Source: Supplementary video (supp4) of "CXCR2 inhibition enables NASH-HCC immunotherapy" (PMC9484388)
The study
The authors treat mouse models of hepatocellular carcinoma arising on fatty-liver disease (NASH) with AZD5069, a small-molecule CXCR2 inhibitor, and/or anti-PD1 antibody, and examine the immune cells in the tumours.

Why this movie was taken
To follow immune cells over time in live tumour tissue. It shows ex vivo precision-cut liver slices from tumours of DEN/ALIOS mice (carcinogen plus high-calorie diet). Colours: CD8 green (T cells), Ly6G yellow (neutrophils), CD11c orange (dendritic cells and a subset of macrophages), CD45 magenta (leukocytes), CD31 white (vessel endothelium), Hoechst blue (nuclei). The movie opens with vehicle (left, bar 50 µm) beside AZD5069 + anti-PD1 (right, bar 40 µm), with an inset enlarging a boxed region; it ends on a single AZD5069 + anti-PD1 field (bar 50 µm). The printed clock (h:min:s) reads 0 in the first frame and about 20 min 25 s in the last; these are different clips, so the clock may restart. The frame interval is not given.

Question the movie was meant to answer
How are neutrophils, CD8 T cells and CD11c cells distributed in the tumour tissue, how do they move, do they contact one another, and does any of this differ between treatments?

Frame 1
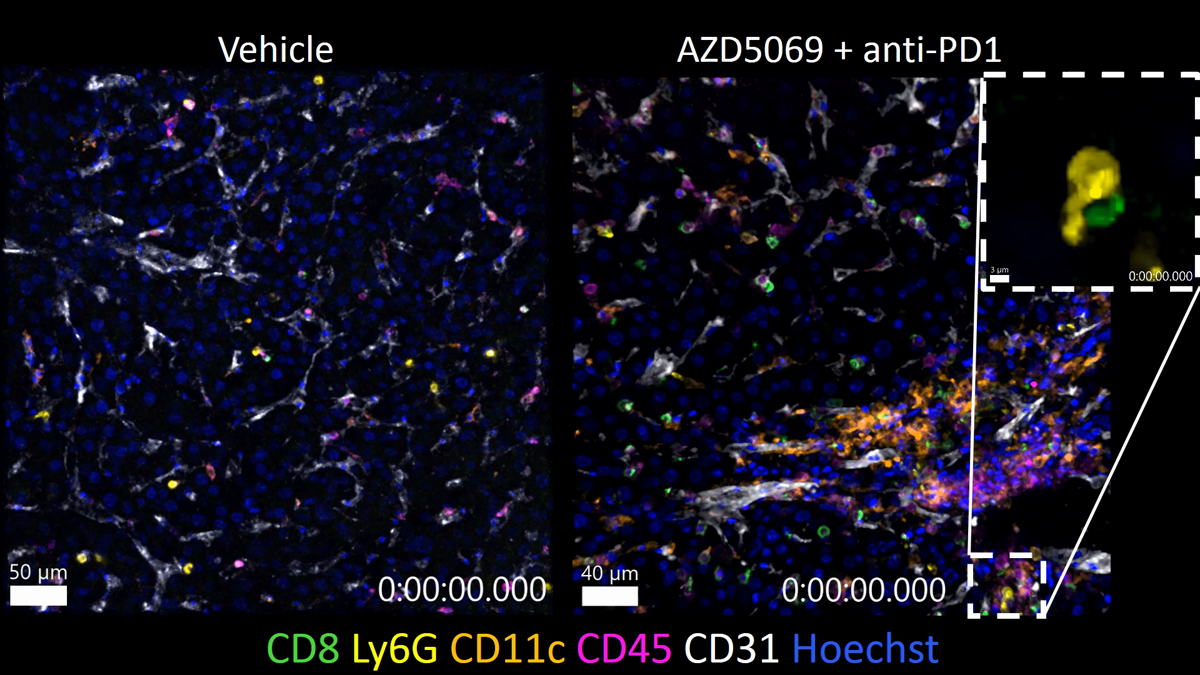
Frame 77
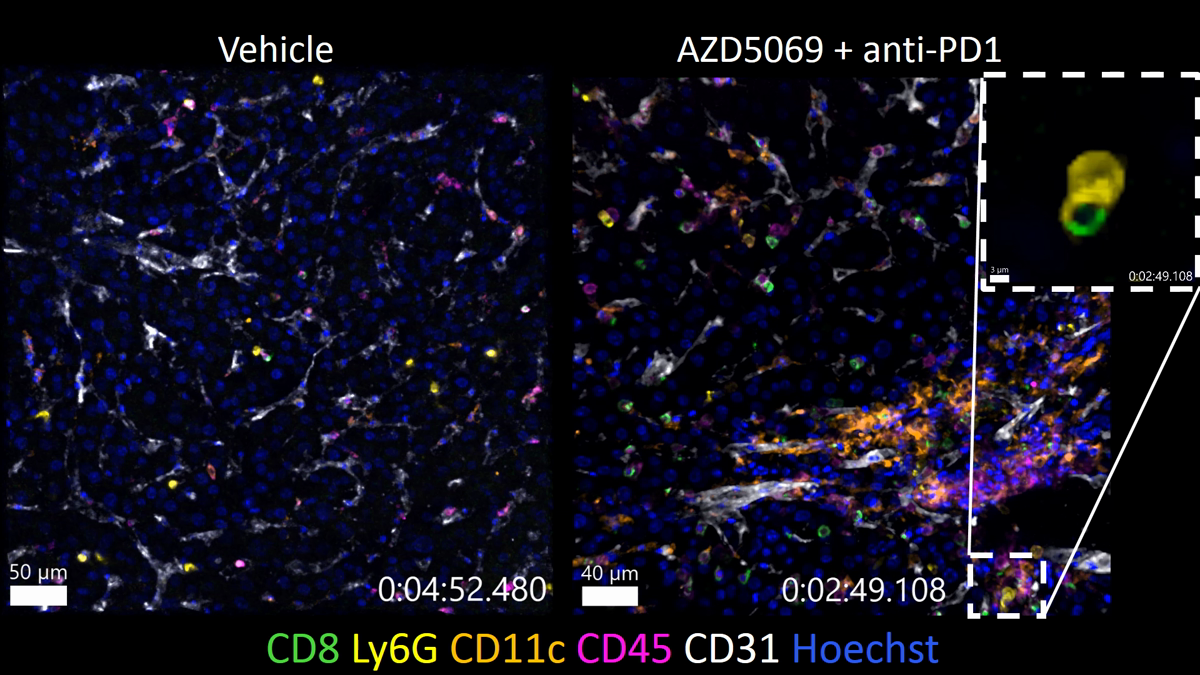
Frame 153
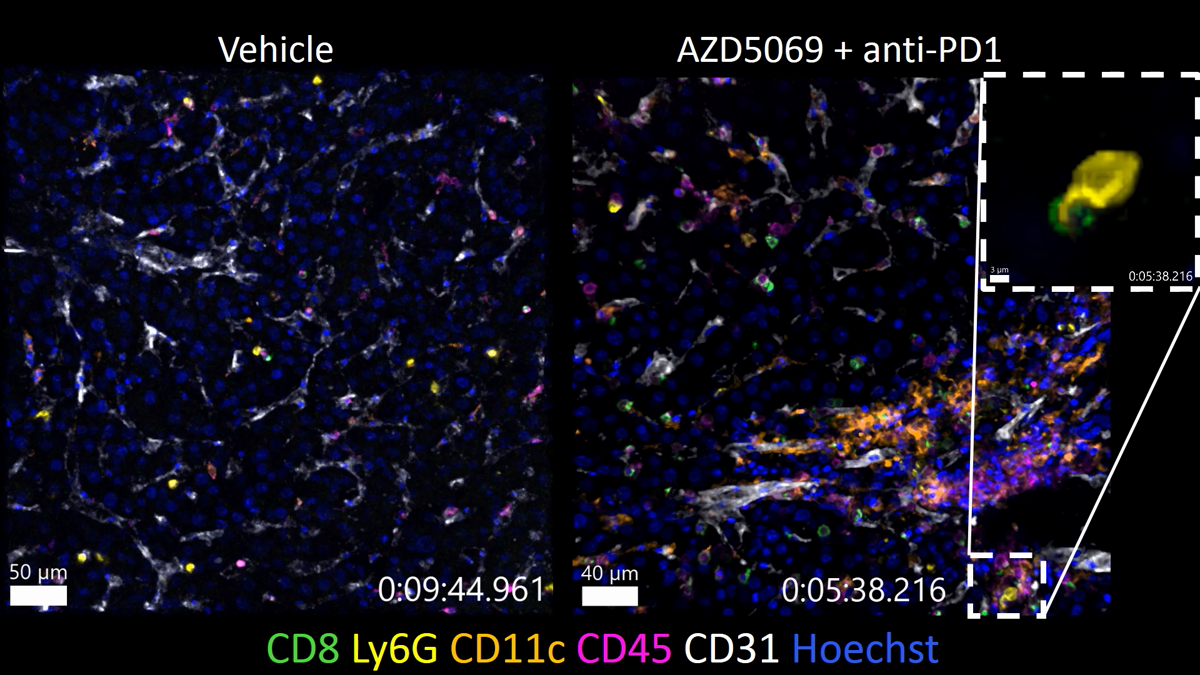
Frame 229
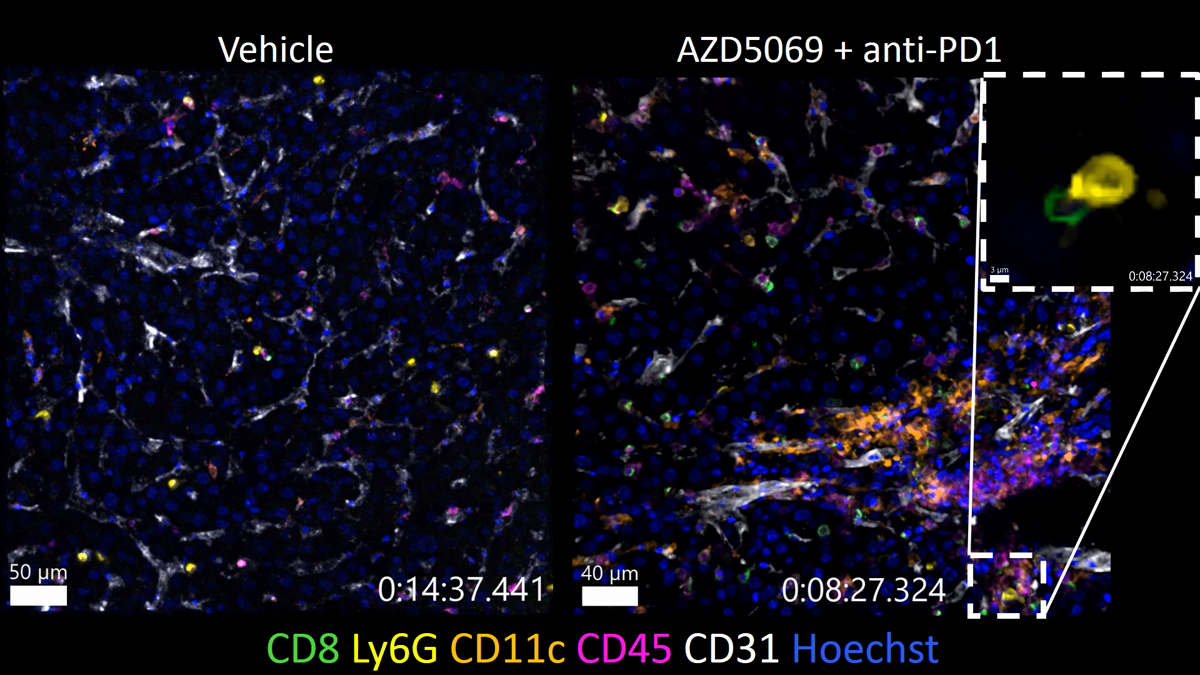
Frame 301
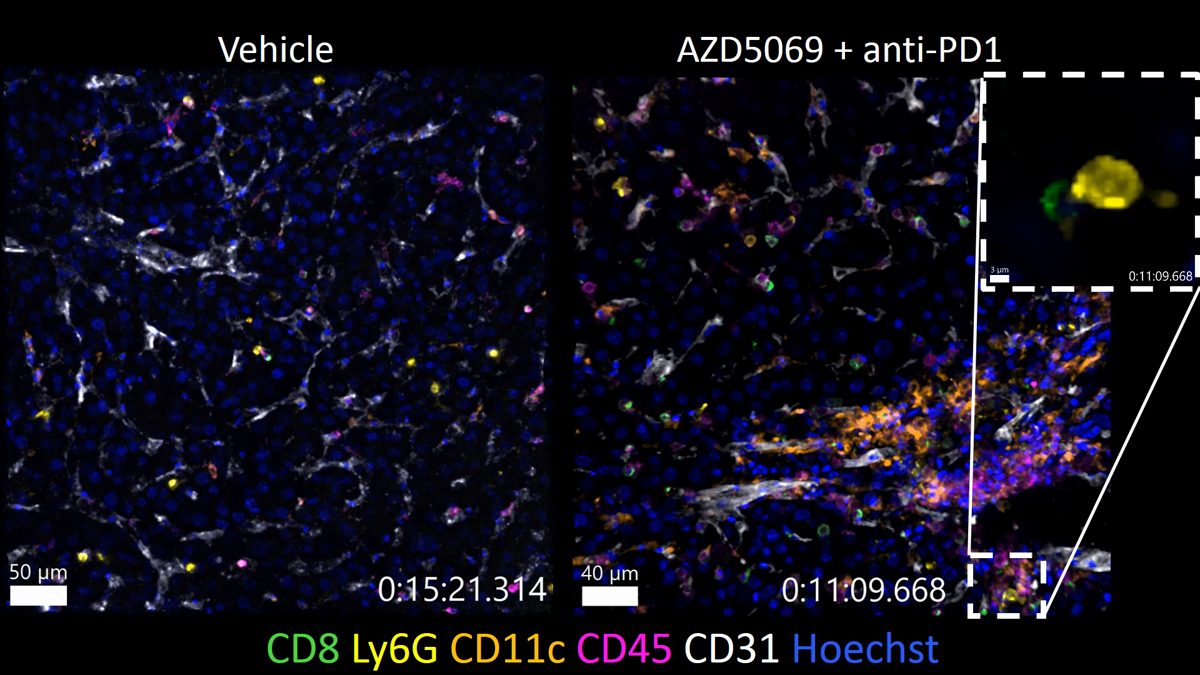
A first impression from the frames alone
A neutrophil stretches a Ly6G tail past a CD8 T cell, loses the tail, leaves a faint Ly6G patch at the T cell's far end and still keeps a narrow contact. Frames: the pair stays apposed for over 11 min. A neck crosses the CD8 ring as the neutrophil elongates away, then thins and is lost by about 7 min, and a faint Ly6G patch remains at the T cell's far end. Knowledge: migrating neutrophils can leave adhesive membrane behind, and leukocytes can exchange membrane by trogocytosis. Inference: the neutrophil may deposit membrane on or beside the T cell, a possible route for passing on ligands. This is one pair, and a strand too thin to resolve remains possible.

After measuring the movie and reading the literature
Neutrophil tail thins beside a T cell
In one cell pair, a neutrophil touching a killer T cell in a tumour slice slowly thins its tail, and the faint spot that remains sits where the tail tip was from the start, so the clip gives no evidence that membrane was passed to the T cell, although it cannot rule it out.

What cannot be settled comes first: the clip is one pair, a colour projection, and no other movie exists. The test that would decide membrane transfer, whether the residual Ly6G patch rides on the T cell after the tail is lost, was run and is inconclusive (17 time points; patch and CD8 agree in x, differ in y; Spearman in y 0.46, p = 0.07).

The inset shows a Ly6G+ neutrophil and a CD8+ cell apposed for about 11 min. The neutrophil starts with a tail; the CD8 ring shifts across it in projection, the tail thins, and a dim patch remains below the ring. That part of the first reader's description is there.

The inset, however, is displayed differently from its source: other channels are removed and dim Ly6G is suppressed. I aligned it to the boxed region (best correlation 0.88-0.90). In 5 of 5 sampled frames from 101 to 141 the source still shows a tip joined to the body when the inset patch is nearly absent. The bridge fades in the source only at about 6:18-7:00, and a weak ridge of mixed colour persists to the last frame.

The spot lies where the tail tip already was: within 2 px of one position in 34 of 35 sampled frames, including the first, though the search box was small and the centroid wanders up to 1.9 µm. Over the clip the CD8 cell moves about 9 µm and the spot about 1 µm net, but most of that CD8 movement came while the tail was still joined. So the patch is not a new deposit; whether its tip later became attached to the T cell is untested. The spot also turns more orange than the neutrophil (green/red about 0.8 against 0.94), so an underlying CD11c+ cell may contribute. Small stationary Ly6G-coloured spots occur elsewhere, far from large Ly6G bodies (13 persistent).

The best account is a neutrophil rear held near one tissue point, stretched as the body turns, then thinned or left behind (about 70%). Adhesion as the cause is inferred. Late contact is unresolved: the gap reaches 0.6-1.0 µm in a projection of a 30 µm stack.

The authors print this pair in supplementary figure 6Y, where the faint patch is visible but unlabelled, and report minutes-long contacts. Tethered neutrophil tails and left-behind fragments are described at vessel walls (PMC13694715; PMC10431918), and neutrophil-to-CD4 transfer in human co-culture (PMC4892539). What is left as new is one such tail beside a CD8 cell. Raw z-planes of Ly6G and CD8 would decide.

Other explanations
1) A separate underlying object (second Ly6G+ or CD11c+ cell, or debris) uncovered as the tail withdraws: about 20%. For: G/R falls to about 0.8, the box is crowded with CD11c/CD45, and isolated spots are common. Against: the same place at frame 1 is bright neutrophil-coloured tip, and it dims gradually.
2) Membrane transferred to the T cell (trogocytosis): about 5%. For: apposition, a patch next to the CD8 ring in the inset, and partial parallel movement of inset patch and CD8 (y Spearman 0.46, p = 0.07, n = 16; 0.76 in x over all frames). Against: the spot was there as the tail tip before retraction; over the clip CD8 moves about 9 µm and the spot about 1 µm net. Not excluded.
3) Other, including an out-of-plane strand or unmixing error: about 5%.
Separately, the pair may lie at different depths with no real contact; a projection cannot exclude this.
Drift (0.9 px field, 1.85 px local), bleaching (body maximum 158-217) and repeated frames do not explain the tail loss.

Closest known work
Nearest opened: PMC13694715 (passages): intravital imaging of neutrophil uropod de-adhesion, with tethered tails of 5-10 µm and fragments of about 2 µm left at adhesion sites. Same: held tail and residual spot. Differs: inflamed vessel walls, GPR84 loss, no T cell. What is left as new here: only that one such tail lay beside a CD8 cell in a treated tumour slice, in one pair, and that pair is already in supplementary figure 6Y.
PMC9484388 (source; passages and figures): same pair, prolonged contact.
PMC10431918 (passages): CD31 promotes uropod detachment; Lyz2-GFP cells elongate before release. No T cell.
PMC4892539 (passages): human PMN-to-CD4 T cell transfer of CD11b, LFA-1, CXCR1 and HLA-I by flow cytometry. Nearest test of the proposed transfer; CD4, co-culture.
PMC3777198 (passages): CD8 moves from T cells to neutrophils through anti-CD8 antibody and Fc receptors: opposite direction, but a caution as these slices carry anti-CD8 antibody.
PMC9786993, PMC9023195 (search openings only): migrasome remnants on retraction fibres.
Neutrophil CXCL12 trails guiding CD8 T cells: a lead from memory; not returned by searches.

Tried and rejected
Segmenting faint patches in the inset alone: area swings between 0 and about 250 px and depends on the region chosen. Yellow index min(R,G)-B reads zero under Hoechst/CD45 overlay, so raw pixels were read too. Local drift from the boxed crop was biased by the static dashed outline and re-measured. A wider-window source tracker jumped onto the neutrophil body and is not used. Patch-versus-CD8 co-movement after tail loss: run, inconclusive. Association of small Ly6G spots with CD8: 0-3 per frame within 3 µm against 0.4-0.7 expected; too few and confounded by clustering, but not against co-location. Could not be run: per-plane continuity of the tail, per-channel Ly6G signal on CD8 membrane, other pairs or vehicle pairs at this zoom.

